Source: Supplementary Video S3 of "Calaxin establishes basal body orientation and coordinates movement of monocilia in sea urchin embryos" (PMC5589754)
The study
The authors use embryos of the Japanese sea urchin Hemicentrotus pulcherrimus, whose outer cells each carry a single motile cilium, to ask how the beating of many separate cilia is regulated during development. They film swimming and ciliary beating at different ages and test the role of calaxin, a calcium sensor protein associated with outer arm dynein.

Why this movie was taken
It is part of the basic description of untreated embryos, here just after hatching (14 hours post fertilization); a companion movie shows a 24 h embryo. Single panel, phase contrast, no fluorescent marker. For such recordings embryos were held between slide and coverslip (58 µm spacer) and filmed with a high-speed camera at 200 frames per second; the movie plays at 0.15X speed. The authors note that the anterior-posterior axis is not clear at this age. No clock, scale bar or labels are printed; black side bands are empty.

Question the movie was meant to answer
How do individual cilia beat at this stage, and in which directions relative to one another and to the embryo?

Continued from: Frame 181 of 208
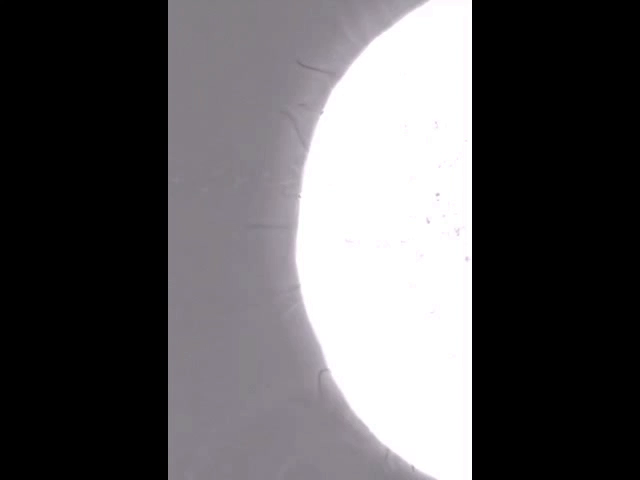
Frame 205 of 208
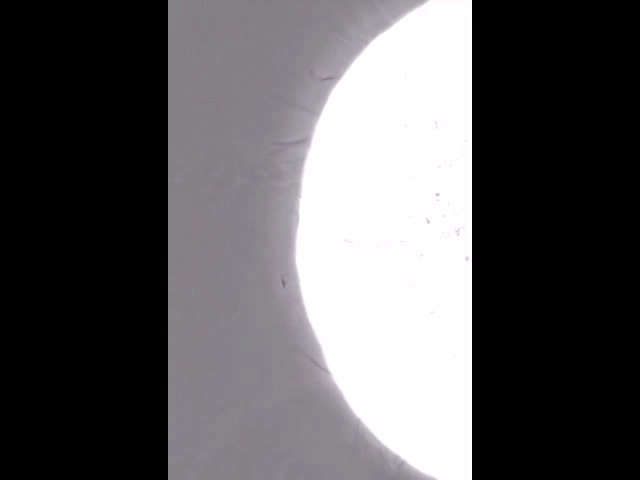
Neighbouring cells beat at different rates, which would explain why near-synchrony forms and dissolves. Over about eight new camera images (120 ms), the lower-flank cilium goes from one sharp basal bend to the next in about 90 ms. A mid-edge cilium above it returns to its dark-spot fold in about the same time, but the next one up arches only about 165 ms after its previous arch, and the highest is only now rebuilding its mirror-image hook. Its upward stroke again goes unseen. Such differences weaken the case for strong flow coupling; dynein output or local load could differ between cells.

The lowest and lower-flank cilia again strike nearly together and toward each other: one rotates about 40° toward mid-edge as the other sweeps down the flank, then both bend into recovery or fade. Earlier the lowest struck while its neighbour recovered, so each keeps its direction while their relative phase shifts; their two latest beats, both about 90 ms long, stayed close.

On the upper flank, one cilium waits folded for 30–45 ms, then extends and fades. The next turns about 60° down the flank across most of the interval, so it strikes unusually slowly or beats in a tilted plane.

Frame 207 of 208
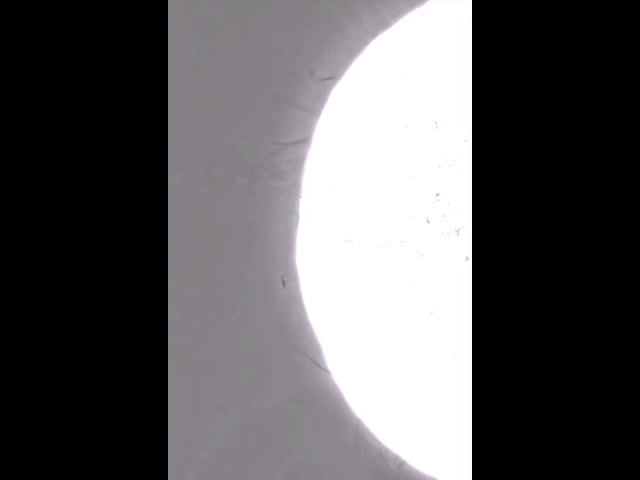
The cilia make no visible progress through their cycles here, because the movie is repeating one camera image, so this is not a pause in beating. Every cilium keeps its shape, including the highest one's mirror-image hook, the compact mid-edge fold and the rod on the lower flank leaning toward mid-edge.

This last view still shows neighbouring cells caught in different phases. Over the whole movie, most followed cilia strike toward the lower flank, while the highest and lowest repeatedly recover in mirror image, and the lowest also visibly strikes the other way. Each cell therefore seems to hold its own beat direction while its phase drifts relative to its neighbours'. Incompletely aligned basal bodies just after hatching would probably explain this, but the movie shows neither basal bodies nor calaxin activity, and tilted beat planes could account for some of the spread.

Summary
Each outer cell of the newly hatched embryo drives one cilium through an asymmetric cycle. The cilium sweeps out nearly straight, bends near its base, folds close to the cell as the bend moves toward the tip, and unrolls ready to strike again. Dynein-driven microtubule sliding is known to power such bending; the folded return should reduce backward drag.

The movie shows about 70 distinct images over roughly 1 s of real time, about 15 ms each at the stated playback speed. Each cell has its own rate. The lower-flank cilium is the fastest and steadiest, near 85 ms per beat (about 12 per second), with a sweep of about 30 ms and a recovery of about 45–60 ms. Two mid-edge cilia average about 115 and 170 ms, and the highest about 115 ms. The lowest cilium varies most, from about 75 ms early on to about 170 ms mid-movie and back to about 90 ms. Most cilia struck toward the lower flank, but the highest and lowest repeatedly recovered in mirror image. These directions persisted while phases drifted: several neighbours recovered, struck and recovered again nearly together around 0.7–0.9 s, then separated. The embryo outline barely moved, and I saw no reversal of direction within a cell.

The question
The movie answers partly. It shows clearly that individual cilia beat with straight effective strokes and curled recoveries (frames 10–22, 73–85), and that neighbours run in different phases through most of it. Relative direction is fairly clear in profile: most cilia strike toward the lower flank, while the lowest strikes the opposite way (frames 10–22, 109–121, 146–157 and 169–181). The highest recovers in mirror image (frames 1, 97, 207), but its full upward stroke was seen only partly, best before frame 97. A short upturned curl on the upper flank (near frames 30, 90, 150 and 204) may be a third reversed cilium, hidden by overlap. Directions are therefore mixed at this age. In the companion 24 h embryo, most clear recovery hooks turn their ends toward the posterior, so directions look more uniform there. Direction relative to the body axis cannot be answered here, because the axis is unclear, only one edge is visible, and tilted beats are foreshortened.

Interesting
First, each cell keeps its beat direction while its phase drifts. Direction may be fixed by basal body orientation and phase by the axoneme itself; in sea urchin embryos the basal foot points along the stroke (PMC11393834). I am fairly sure of the pattern but not of its cause. Filming individual cells, then labelling their basal feet, would test this.

Second, near-synchrony forms and dissolves. Three cells kept in step for about one beat, and once the extensions ran as a short sequence against the stroke direction. This could be weak flow coupling or chance between cilia of different frequencies; my confidence is low. Longer recordings, phase statistics against shuffled data, and raised medium viscosity would help separate these.

Third, beat length changes within a cell. In the middle of the movie (about frames 60–155) the lowest cilium, one mid-edge cilium and one on the upper flank each stretched the extended part of the beat, up to about 200 ms, then returned to shorter cycles, while the lower-flank cilium kept its pace. Dynein drive, perhaps under calcium control, or load may vary locally; a change in tilt could add to it. I am fairly confident of the change and unsure of its cause. Other cilia shrink to a dark spot or wait folded for 30–60 ms, which suggests tilted beat planes or brief pauses. Fast multi-plane imaging with a calcium reporter, and comparison with calaxin-depleted embryos, would distinguish these.

